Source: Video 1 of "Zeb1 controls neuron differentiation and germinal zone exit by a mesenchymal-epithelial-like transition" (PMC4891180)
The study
The authors work with granule neuron progenitors and granule neurons purified from the cerebellum of postnatal day 7 mice. They alter the level of the transcription factor Zeb1 and examine differentiation, cell shape and migration in dissociated cultures and in cerebellar slices.

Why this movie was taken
It appears to be the reference movie, without added Zeb1, for comparison with a companion movie of Zeb1 over-expressing cells; the caption names no Zeb1 treatment but does not use the word control. Cells were nucleofected and plated at low density of poly-L-ornithine coating for live spinning-disk confocal imaging. Green is Centrin2-Venus, which marks the centrosome (the paper also uses it as a cytoplasmic marker). Red is RFP-UTRCH ABD, an actin-binding domain that reports f-actin. There is a single panel with both colours merged. The printed clock (hours:minutes:seconds) runs from 00:01:10 to 02:58:57 over 72 frames, about 2.5 min apart on average. Scale bar 10 µm. Whether frames are single planes or projections is not stated.

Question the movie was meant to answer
How does a granule neuron move in dissociated culture, and where are its centrosome and f-actin while it does so?

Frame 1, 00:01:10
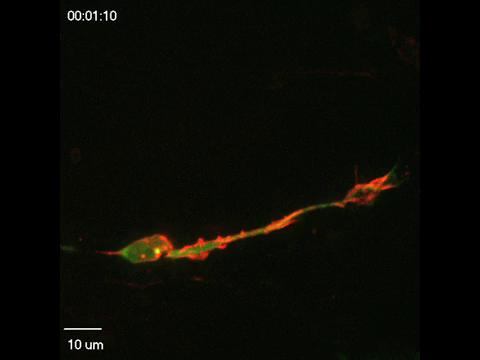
This is a cerebellar granule neuron, a small cell that in vivo leaves its germinal zone and migrates inward to settle in the internal granule layer. In migrating granule neurons generally, movement is two-stroke: the centrosome advances into the proximal leading process, then the nucleus and soma follow, with microtubule motors and actomyosin supplying the force. Actin flow and contraction ahead of the soma are thought to help pull both forward. Here the cell has only a coated surface to crawl on, with no glial fibre or tissue, so the movie tests what its own machinery can do.

The neuron is already polarized. An elongated soma about 13 µm long bears a thick process some 60 µm long on one side and a thin, probably trailing, process on the other. The Centrin2-Venus centrosome is the brightest spot in the soma, on the side facing the thick process, so that process is probably the leading one; it has not yet entered it. F-actin lines the soma cortex on that same side, studs the proximal process with small protrusions, thickens again midway, and fills the distal growth cone, which extends a filopodium. This looks like a cell set to migrate, but one frame cannot show movement.

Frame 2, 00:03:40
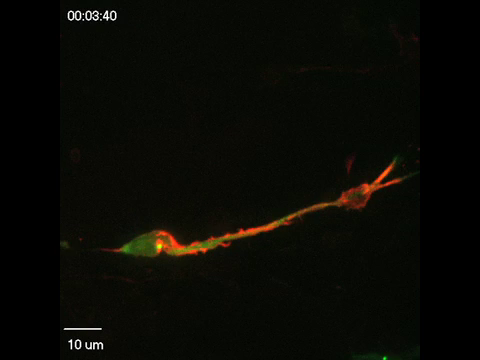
The neuron is remodelling its actin at both ends of the leading process, but the soma has not yet travelled: its rear stays in place, and the centrosome shifts only about 1 µm, much of it with the soma. F-actin now thickens around the centrosome and forms a continuous band from the front cortex of the soma into the base of the process, where a notch had separated them. This may be an actomyosin link that could carry tension between process and soma, though the reporter shows neither myosin nor force, and a slight change in focus could also fill the notch.

Along the proximal process, the largest side protrusion has shrunk while others changed shape, so these are short-lived, probably actin-driven ruffles. The growth cone has condensed into a compact body with two actin-rich prongs. One reaches a few micrometres farther out, so the tip is exploring the substrate while the soma waits.

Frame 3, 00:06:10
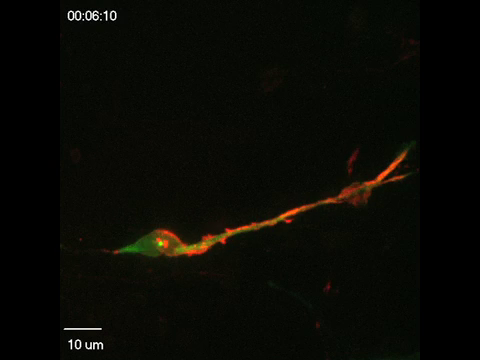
The neuron is pushing its leading tip outward while its soma begins to change shape, though it has not clearly moved as a whole. The thicker distal prong grows about 4-5 µm, probably by actin assembly at its end with cytoplasm following. The growth-cone body stays in place and loses some f-actin, as the shaft just behind it gains it. Actin may be redistributing from the body into the shaft and prong, but local assembly and disassembly would look the same.

In the soma, the rear tapers into a cytoplasm-filled cone while the front fills out by roughly 2 µm toward the process, suggesting that contents are shifting forward. The Centrin2-Venus centrosome moves less than about 1 µm and now sits near the middle of the cell body, so it is not leading this step. The f-actin around it has broken into a few discrete clumps, while the front cortical band persists, so any link to the process probably runs along the cortex.

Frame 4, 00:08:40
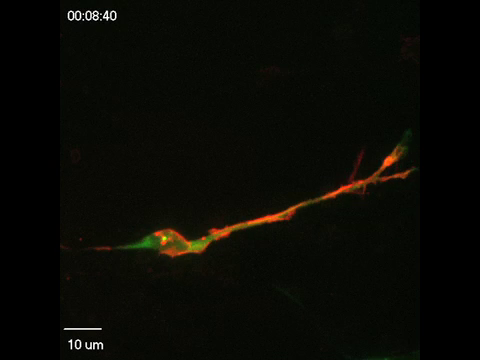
The neuron has begun to bring its rear forward. The rear cone thins into a trailing process and the rounded rear of the soma advances about 3-4 µm, but the front gains only about 1 µm, so the body is compacting more than travelling. Cytoplasm now fills a swelling at the base of the leading process, set off from the soma by a sharper neck. In migrating neurons elsewhere, such a dilation often precedes nuclear movement. The centrosome has not entered it, advancing only about 1 µm and staying among f-actin clumps. F-actin also builds along one side of the soma cortex, where contraction might help squeeze contents forward, though myosin is unseen.

Distally, the broad growth-cone sheet has collapsed to a few thin spikes. The thicker prong instead gathers f-actin into a knot behind a cytoplasm-filled fan whose tip advances roughly 3 µm, while the other prong lengthens slightly. The earlier "growth-cone body" was therefore probably a transient lamella on the shaft, with exploration now centred at the two branch tips.

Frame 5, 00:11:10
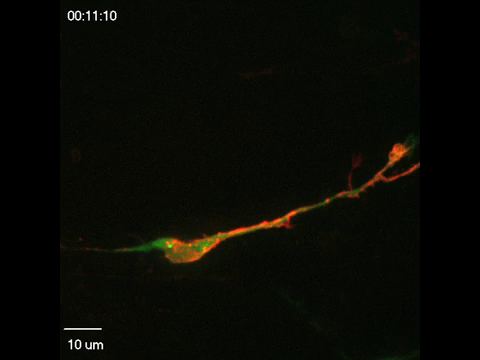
The neuron has now made its first clear somal step: the cell body slides about 3 µm forward into the swelling at the base of the leading process, rear and front advancing together. The sharp neck has opened into a broad taper, so the swelling did precede this step. The dim, rounded region that is probably the nucleus fills most of the soma, with Centrin2-Venus cytoplasm ahead of it and in the rear cone.

The centrosome goes only about 2 µm, partly sideways, and ends at the rear edge of the soma. The nucleus has probably overtaken it, so this step lacks the centrosome-first order; nuclear rotation could contribute. F-actin lines both sides of the soma and the front taper, consistent with cortical pulling or squeezing, but which dominates is unresolved.

Distally, the actin knot rounds up and advances about 3 µm while its fan gains little. The other branch reaches the field edge, and the shaft between loses f-actin.

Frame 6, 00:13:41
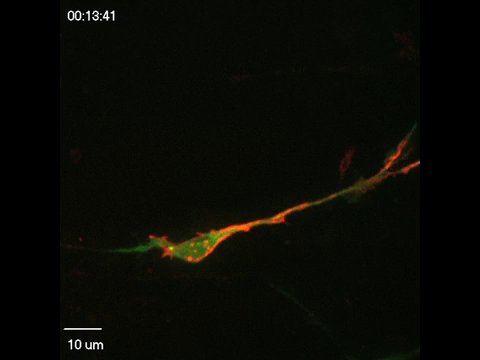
The neuron takes a second somal step of about 3 µm, and its centrosome is left behind. The widest part of the soma moves toward the leading process as its rear narrows to a tight neck. The Centrin2-Venus spot shifts less than 1 µm and now sits in that neck, behind the probable nucleus. This strengthens the earlier reading that the soma is not following a centrosome-first advance here. The centrosome may be held by rear microtubules or adhesion, or simply not pulled.

Spiky f-actin protrusions appear around the neck and trailing-process base, perhaps membrane left attached as the rear withdraws. F-actin also thickens at the base of the leading process and lines the front flank of the soma, so pulling from ahead and rear squeezing both remain possible. Discrete f-actin puncta replace the diffuse somal signal, though a focus change could contribute.

Distally, the actin knot unfolds into a streak behind a thin spike reaching about 3 µm farther, while a cytoplasm-filled lamella spreads from the shaft behind the fork.

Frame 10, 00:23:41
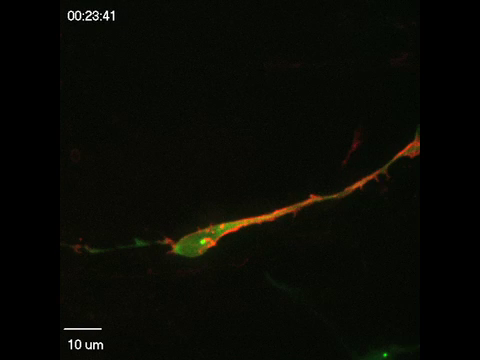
The neuron pauses its soma and brings its centrosome forward, so the order seen in the last two steps reverses. The centrosome stays in the rear neck until about 16 min, then covers roughly 9 µm, about 4 µm in the first 2.5-min interval and 2 µm in the last. The widest part of the soma barely moves, and its rear advances only 1-2 µm at the end. The centrosome was therefore held back only temporarily. It has probably been drawn past the nucleus, perhaps by dynein pulling on microtubules anchored ahead, though nuclear rotation could also carry it.

F-actin puncta shift toward the front of the soma, and a hook of f-actin now joins the centrosome region to the front cortex, while the rear cortex is poor in f-actin. This fits traction from ahead better than rear squeezing, but myosin remains unseen.

Distally, the neuron withdraws or thins away one branch and consolidates the other, which broadens with f-actin at the field edge. The trailing process thins further.

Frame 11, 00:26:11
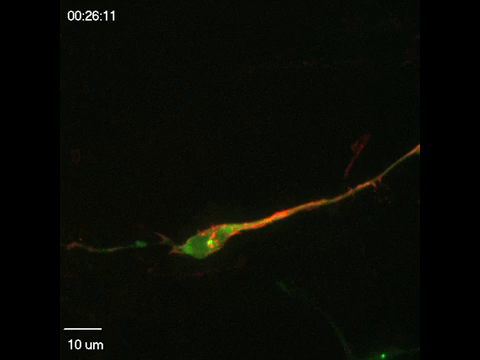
The neuron resumes somal movement, now with its centrosome keeping pace. The rear and the widest part of the soma advance about 1.5-2 µm, and the Centrin2-Venus centrosome moves about 2 µm. It stays at the front edge of the dim, probable nucleus, which supports the view that it was drawn past the nucleus during the pause. Cytoplasm collects ahead in a front swelling with a sharper shoulder at the process base, resembling the dilation before the first step, but the centrosome has not entered it.

The f-actin hook to the front cortex has been replaced by clumps beside the centrosome and a short bar reaching the opposite cortex. This link is therefore remodelled within minutes, and is unlikely to be a fixed tow-line.

The leading shaft loses side protrusions, straightens and gains an f-actin thickening, while its end at the field edge narrows. It may be under tension, though detachment could also straighten it. Behind, f-actin spikes stay near their old position as the rear tapers away, consistent with lingering adhesion.

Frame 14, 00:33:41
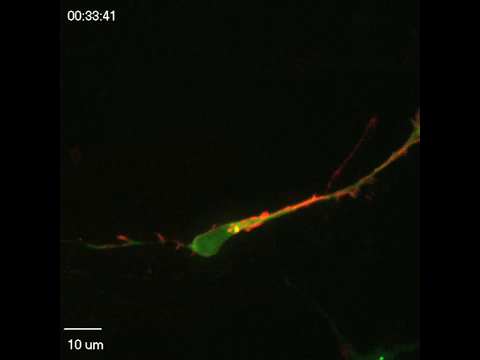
The neuron now makes a true centrosome-first advance: its Centrin2-Venus centrosome travels about 8 µm, roughly 2-3.5 µm per 2.5 min and fastest at the end, while the rear and widest part of the soma gain only about 2 µm. The centrosome passes through the front swelling into the dilated base of the leading process, well ahead of the probable nucleus, and the soma stretches into a club shape. This is the two-stroke order missing from the first steps, so the neuron can use both patterns.

F-actin largely clears from the soma, with its puncta moving forward alongside the centrosome, and concentrates along both sides of the dilated process and its shaft. That favours pulling from ahead, perhaps by actomyosin together with dynein, over rear squeezing; a focus shift could exaggerate the clearing, and neither motor is labelled.

The leading process broadens with f-actin spikes at the field edge, which could provide anchorage. A dim f-actin thread touching its shaft, poor in Venus, lengthens from about 13 to over 20 µm behind a growth-cone-like tip; it may be a thin side branch or another cell's neurite. Behind, the trailing process keeps actin-rich spikes while its link to the soma thins.

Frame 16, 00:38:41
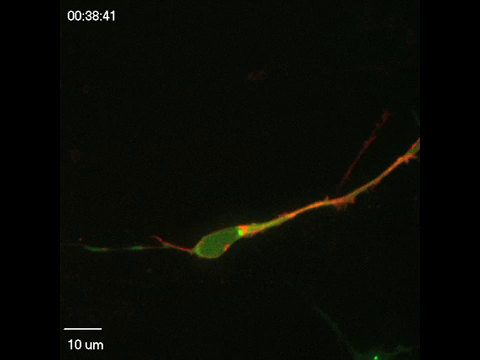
The neuron has started the second stroke: its centrosome stalls while the soma catches up. The Centrin2-Venus centrosome gains about 1 µm in the first 2.5 min, then only shifts sideways. The rear and widest part of the soma advance 1-1.5 µm, and the front fills out more, by roughly 2-3 µm. The club becomes an oval reaching the centrosome, probably because the nucleus is moving or deforming into the dilation; nuclear shape is inferred from the dim interior.

F-actin puncta gather into a compact cap just ahead of the centrosome, at the neck, where actomyosin might pull the soma or brake the centrosome. A thin f-actin rim also returns around the soma, including its rear, so pushing from behind cannot be dismissed as readily as before.

Behind, the trailing spikes give way to one straight f-actin strand joined to the soma, perhaps a tether under tension. Distally, the leading process's spread at the field edge narrows, so the renewed spreading was brief.

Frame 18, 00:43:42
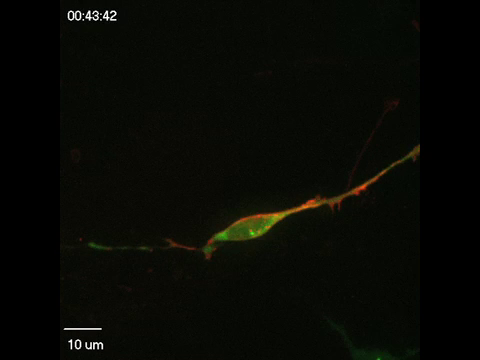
The neuron carries the second stroke through: its soma advances about 8-9 µm in 5 min, roughly evenly, the fastest step so far. The Centrin2-Venus centrosome gains only about 2.5 µm, then nearly stops. The dim, probable nucleus thus draws level with it, and the centrosome now lies along one flank of a spindle-shaped soma with cytoplasm again collecting ahead.

The f-actin cap first splits into clumps on opposite sides of the neck, then gives way to puncta beside the centrosome as the soma fills that space, while the opposite front cortex stays lined with f-actin. The neck may be opening as the nucleus enters; contraction or disassembly could each remodel the cap. Behind the nucleus, cytoplasm forms a cone without a strong f-actin rim, favouring pulling over rear squeezing.

An f-actin-rich foot stays near the old rear, probably still adherent, while the trailing strand is drawn forward. On the leading process, an f-actin ruffle rises and largely collapses within minutes.

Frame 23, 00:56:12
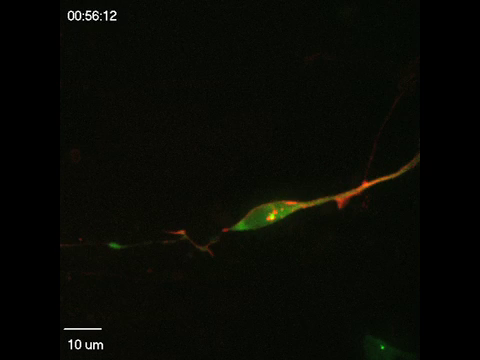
The neuron has moved from a separate nuclear stroke to a slower glide in which soma and centrosome travel together. In 12.5 min the soma gains about 5 µm, well below its previous pace, while the Centrin2-Venus centrosome covers 6-7 µm in uneven steps. It also crosses from the soma's flank toward its midline, ending just ahead of the dim, probable nucleus. Nuclear turning or a changing microtubule pull could recentre it, without a new advance into the leading process.

F-actin puncta cluster tightly around the centrosome by 51 min, extend toward one cortex at 53 min, then compact again. They may be a centrosome-linked actin network or labelled vesicles; overlap in depth could exaggerate the contact.

On the leading process, spikes give way to a broad f-actin ruffle that partly collapses, staying roughly in place as the soma approaches, so it could mark a temporary adhesion. Behind, the adherent foot persists while its link to the soma thins almost to nothing, and a cytoplasmic bead farther back moves forward about 5 µm, suggesting gradual withdrawal of the trailing process.

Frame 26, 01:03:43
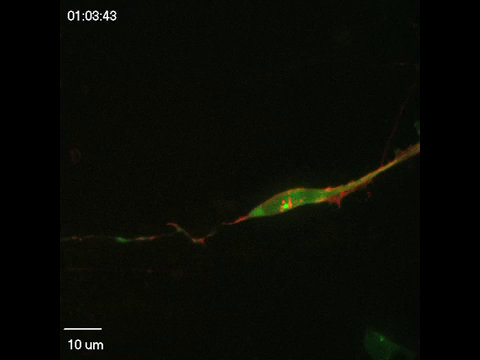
The neuron keeps gliding with nucleus and centrosome together, while a new swelling fills at its front. In 7.5 min the rear advances about 6 µm and the Centrin2-Venus centrosome nearly 5 µm, both at about 1-2 µm per interval. The front fills farther, so the process base becomes a broad swelling reaching the stationary f-actin ruffle. That ruffle's fixed position supports its being an adhesion, possibly a foothold for traction. The centrosome has not entered the swelling and lies nearer one flank, beside the front of the dimmest region, which is probably the nucleus. A second, less dim patch now shows inside the swelling, so it may be cytoplasm alone or the front of the nucleus pushing past the centrosome.

F-actin puncta spread forward from the centrosome while f-actin lines both sides of the front, then mostly clear as a short bar forms beside the centrosome. This again looks like rapid network turnover, although focus could contribute.

Behind, the foot shifts about 2 µm rearward while the bead advances toward it. The trailing remnant is therefore shortening between them, perhaps by contraction or recoil as its faint link to the soma weakens, rather than simply being reeled in by the soma.

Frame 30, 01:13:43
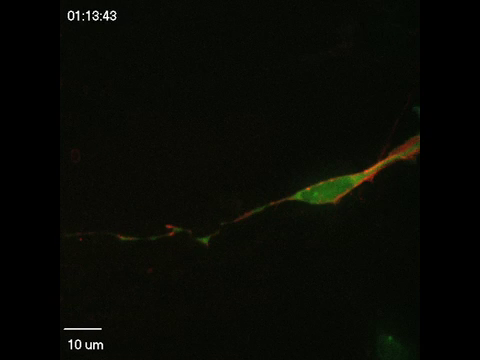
The neuron's soma glides past its centrosome, and the nucleus probably overtakes it again. The soma's widest part advances roughly 9 µm in 10 min, while the Centrin2-Venus centrosome gains 5 µm by 71 min, slowing from about 2 to 1.3 µm per interval. From 01:06 to 01:11, with the centrosome still sharp, it lies in the rear part of the soma while a smooth oval about 10 µm long, large enough to be the nucleus, fills the soma ahead. A small, dimmer patch persists just behind the centrosome, so the nucleus could instead be stretched around it. By 01:13 only a faint spot remains in the rear third, probably because focus changed, as the neighbouring cell also blurs; the loss of puncta is therefore uncertain.

The soma's front passes the f-actin ruffle, which stays nearly fixed, shrinks to a spike and merges into the flank. That strengthens the foothold idea. F-actin concentrates at the front flank and process base, favouring pulling, and spreads broadly at the field edge.

The rear cone first stretches, then its soma end pulls forward, leaving cytoplasm in the trailing process. The foot and bead barely move, so the remnant's shortening has paused.

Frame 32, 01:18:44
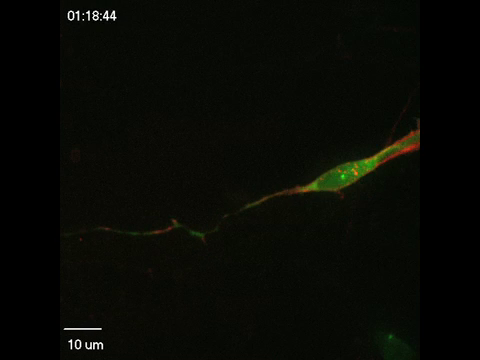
The neuron keeps gliding, but its centrosome now outpaces the soma again. The rear advances about 2 µm per 2.5 min, while the Centrin2-Venus centrosome, sharp again by 01:16 in the rear half of the soma, covers 4-5 µm in the next interval. It ends mid-soma, at the front edge of a dim oval that is probably the nucleus. If the oval seen ahead of it earlier was the nucleus, the centrosome's lag lasted only about 10 min, so the two can swap order within one glide. Microtubule pulling from ahead could be drawing the centrosome past the nucleus.

F-actin puncta reappear around the centrosome, then gather mainly ahead of it, so their earlier loss was probably mostly a focus effect. Cortical f-actin weakens along the soma, while a thick band builds along one side of the widening leading process, favouring traction ahead.

A flank corner first draws inward, then nearly holds position as a spike while the soma slides past, probably a lingering adhesion. The trailing foot stays put as cytoplasm and f-actin stretch along the rear process, so that link persists.

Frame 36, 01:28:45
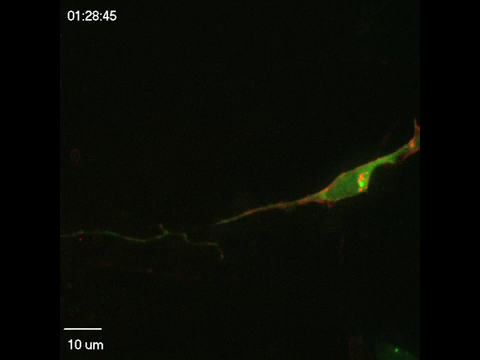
The neuron's glide stalls and then slips backward, probably because it loses anchorage ahead. Soma and Centrin2-Venus centrosome advance at first, the centrosome by nearly 4 µm in one interval. The soma reaches its farthest point at about 01:24; its rear then draws back about 4 µm by 01:28, while the centrosome still creeps forward until 01:26 before moving back nearly 3 µm. The rear begins to retreat while the leading process is still broad, but most of the slip comes as that process's f-actin band breaks up and it narrows to a thin shaft, leaving an actin-rich patch and spike near the field edge. This fits partial detachment, although active shrinkage of the process could look the same.

The centrosome reaches a flank shoulder at the front edge of the dim, probable nucleus. F-actin puncta, sparse at 01:21, regather there into a compact transverse cluster. This arrangement persists through the slip, so the cluster alone does not ensure forward movement.

Behind, cytoplasm and f-actin extend back along the trailing process, perhaps pulling rearward. Its thin link to the foot and bead can be traced until 01:24 and shows a gap from 01:26, so that distal part has probably separated; severing alone would not explain backward slip.

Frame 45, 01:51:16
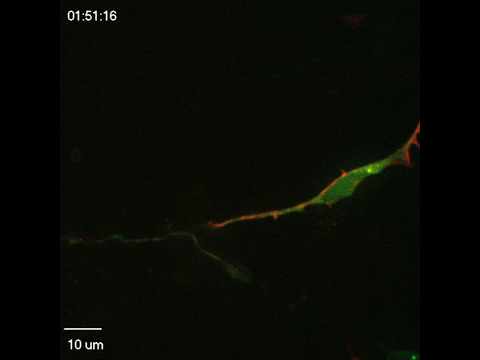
The neuron reverses its slip mainly through its centrosome, which moves forward again while the cell body stays behind, a centrosome-first phase not yet followed by the nucleus. The Centrin2-Venus centrosome holds still until 01:36, advances about 3 µm by 01:41, then slows. It ends at the base of the leading process. The soma's rear first inches about 2 µm forward but gives this back by 01:51, so the widest part, with the probable nucleus, ends about 2 µm behind as the soma elongates.

F-actin puncta compact around the centrosome before it moves, appear ahead of it by 01:43, then largely fade. Nearer the field edge, a lamella gives way to a spike, then a fan and a fork rich in f-actin. New anchorage there may let microtubule motors pull the centrosome, but is not yet enough to pull the soma.

The trailing process stays rich in f-actin and its tip hardly retreats, so it may be resisting. The distal piece it shed sends out a branch roughly 9 µm farther, ending in a growth-cone-like swelling. Because this piece was in line with the trailing process until the link parted, it is probably this neuron's own, still able to grow; another neuron's neurite lying along it cannot be excluded.

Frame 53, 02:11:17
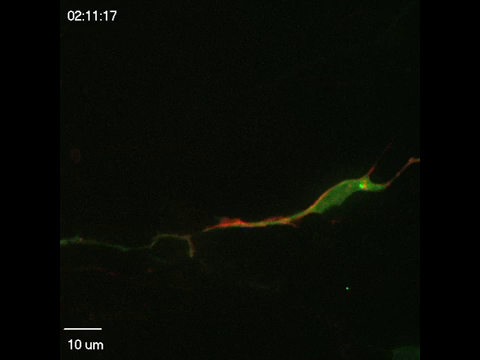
The neuron's centrosome-first phase aborts: the nucleus never follows, and the cell loses ground, probably because its leading process lets go of the substrate. The distal fork collapses by 01:58 into a single shaft. F-actin then concentrates at the base of that shaft as the rest thins to a thread, which swings about 10 µm sideways at the field edge. The soma shifts 2-4 µm backward and sideways with it. The Centrin2-Venus centrosome, unresolved at 01:58-02:01, reappears about 2-3 µm back, then moves mainly sideways, staying ahead of the probable nucleus. Thus a forward centrosome alone does not ensure a nuclear stroke.

At the front shoulder, an f-actin spike shortens and regrows along the dim thread that has touched the leading process since early on. It is probably a contact point or adhesion on that thread, rather than a new filopodium searching for anchorage. F-actin puncta regather beside the centrosome.

The trailing process keeps its reach, gains an f-actin-rich spread near its tip and touches the shed piece again by 02:06, so opposing traction is plausible. That piece's branch loses its growth-cone-like swelling and its bright shaft shortens by roughly 14 µm, but a faint strand and tip persist farther out. It has therefore thinned or left focus rather than fully retracted.

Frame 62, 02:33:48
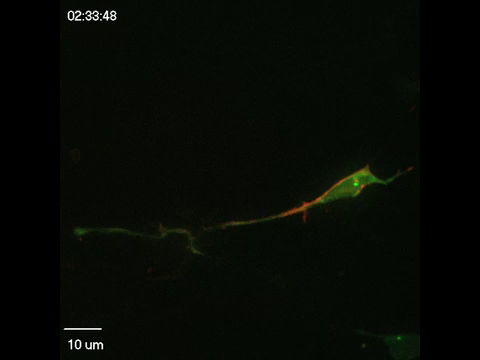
The neuron stays stalled, compacting rather than migrating. Its rear slips slightly back until about 02:21, then draws forward roughly 4 µm. The Centrin2-Venus centrosome, unclear from 02:18 to 02:24, ends within 2 µm of its earlier position, ahead of the probable nucleus. The leading process, once beyond the field edge, has withdrawn or thinned until its visible tip lies about 10 µm from the soma, leaving little anchorage for a nuclear stroke.

The shoulder spike shrinks, but the dim thread stays attached there, and from 02:26 that corner is drawn to a point with f-actin, as if the soma were tethered to it. A continuous f-actin line runs from the corner along one flank into the trailing process, perhaps under tension. The trailing process loses its actin-rich distal spread and thins, while f-actin gathers nearer the soma and side spikes come and go.

A neighbouring cell meanwhile moves about 4 µm into view, so the stall is probably specific to this neuron. The shed distal piece shows a swelling at its far end, near the field edge, and still no soma, which fits a severed or faintly bridged part of this neuron's trailing process.

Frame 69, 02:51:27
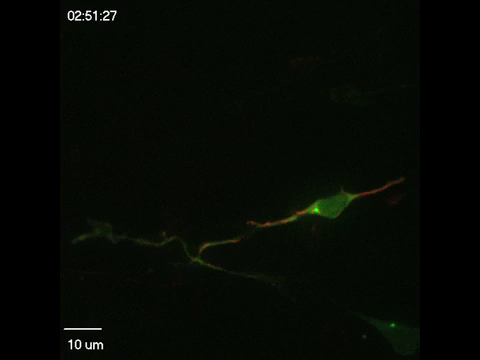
The neuron appears to be reversing its polarity: its centrosome has crossed to the side facing the former trailing process, which may now serve as the leading one. Until about 02:41 soma and Centrin2-Venus centrosome drift roughly 5 µm that way together. The soma then gains about 3 µm, while the centrosome, unclear at 02:46-02:49, reappears at the opposite pole, about 8 µm farther on. Microtubule pulling from the better-anchored process or rotation of the nucleus could carry it; the crossing itself is not resolved.

F-actin leaves the shoulder and flank and gathers at the base of the former trailing process, beside the centrosome by 02:51. This repeats its earlier association with the likely traction side. The old leading process remains as a thin f-actin strand, and the soma's corner lets go of the dim thread.

The former trailing process reaches back to the shed piece and meets it at a bend by 02:41. The process then thins in its middle and a gap opens there by 02:51, leaving its distal end on the shed piece. The shed piece's other branch brightens along the faint strand already present, until it reaches over 20 µm toward the neighbouring cell's process, so this is partly refilling of an existing track.

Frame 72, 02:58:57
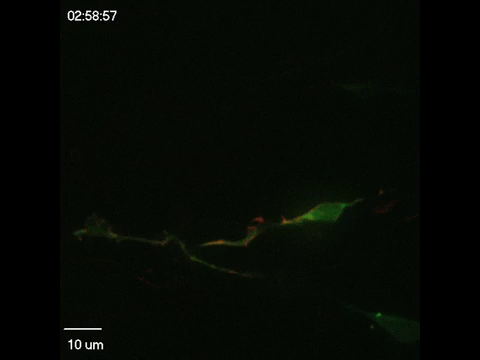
The neuron continues its apparent reversal: the old leading process becomes a short trailing tail, and the soma follows the other way. That process withdraws about 12-13 µm by 02:56, leaving an isolated f-actin spot that may be an adherent scrap or the end of an invisible thread. The soma's rear shoulder is drawn in, then its widest part shifts about 2 µm toward the former trailing process in the last interval, while one rear corner stays put, probably adherent. Cytoplasm and f-actin fill the new front cone.

The Centrin2-Venus centrosome is not sharply resolved after 02:51, though the cone it entered stays the brightest part of the soma. The neighbour's centrosome stays sharp, so a different depth within this cell is likelier than whole-field blur. Whether it still leads is unknown.

F-actin in the new leading process breaks into patches, then forms ruffles where the proximal part meets the distal end left on the shed piece. That end then loses its visible link to the shed piece and is joined to the soma's process again, so the cell has probably re-established its own process rather than captured a foreign one. The neighbour advances 4-5 µm, so conditions still permit migration.

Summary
This granule neuron crawls with a long leading process and repeatedly brings its soma and centrosome forward, in an order that varies. The first somal steps (about 9-14 min) leave the centrosome in the rear neck. It then advances about 9 µm while the soma pauses (14-24 min). A classic two-stroke follows: the centrosome enters the dilated process base by 33 min, and the soma catches up by 8-9 µm between 39 and 44 min. From 44 to about 84 min the soma mostly glides; the nucleus probably overtakes the centrosome around 01:06-01:13, and the centrosome regains the lead by 01:18. Net somal travel peaks near 60 µm at about 01:24, roughly 43 µm/h.

The soma then slips back as the leading process narrows and the distal trailing process separates. The centrosome alone advances (01:36-01:51), but no nuclear stroke follows. The distal leading process collapses, the cell stalls, and by the end the soma lies roughly 10 µm behind its farthest point. By 02:51 the centrosome reappears on the trailing side, and the old leading process shrinks to a tail by 02:58. This fits a polarity reversal after lost anchorage, though the cause is inferred.

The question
Partly answered. The neuron moves saltatorily, then by gliding, and its soma follows the leading process. The centrosome usually lies beside or ahead of the probable nucleus; it leads clearly at 00:33:41, lags in the rear neck at 00:13:41 and probably again at 01:08-01:11, and lies on the soma's flank at 00:43:42. F-actin concentrates in the leading process, its base and the front cortex, and in puncta around the centrosome (01:28:45); the rear cortex is often poorer. This favours pulling from ahead, as other granule-neuron work finds: actomyosin gathers ahead of the nucleus, f-actin does not accumulate behind it, and cutting the leading process arrests the soma (PMC7490296).

Force itself is not shown, because myosin and adhesions are unlabelled. The nucleus is only inferred, focus loss hides the centrosome at key moments, including the end, and this is one neuron. The f-actin reporter dims in the soma by about three quarters while Venus hardly falls, probably by bleaching, so f-actin can be compared by place but not by level between early and late.

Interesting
1. F-actin puncta accompany the centrosome, regathering around it during both advance and slip (01:28:45). They could be a centrosomal actin network, as described in lymphocytes (PMC4802043), or labelled vesicles. I am confident of the association, but not of its nature. Super-resolution imaging with Arp2/3 or formin inhibition, plus endosome markers, would distinguish these.

2. The neuron apparently reverses after its leading process detaches, with the centrosome crossing by 02:51. Anchorage may thus set polarity, with the centrosome following. I am moderately sure of the reversal but unsure of its cause; phototoxicity is possible, although a neighbour kept moving. Laser-cutting the leading process, with a nuclear label and dynein inhibition, would test this.

3. The distal trailing process parts from the cell at about 01:26, then grows a branch with a growth-cone-like end (01:28-01:51) and later touches the cell's process again. It was followed as part of this neuron before the break, so it is probably a severed piece that stays active without a soma. I am fairly confident of its origin, less so that it was fully cut off. Sparse multicolour labelling with a wider field would settle this; laser severing would test autonomy.

4. A dim f-actin thread touches the leading process from the start, grows to about 30 µm by 00:56, and later holds a corner of the stalled soma to a point (02:26-02:34). It may be a side branch or another cell's neurite acting as a tether. A membrane label and an adhesion marker would tell.

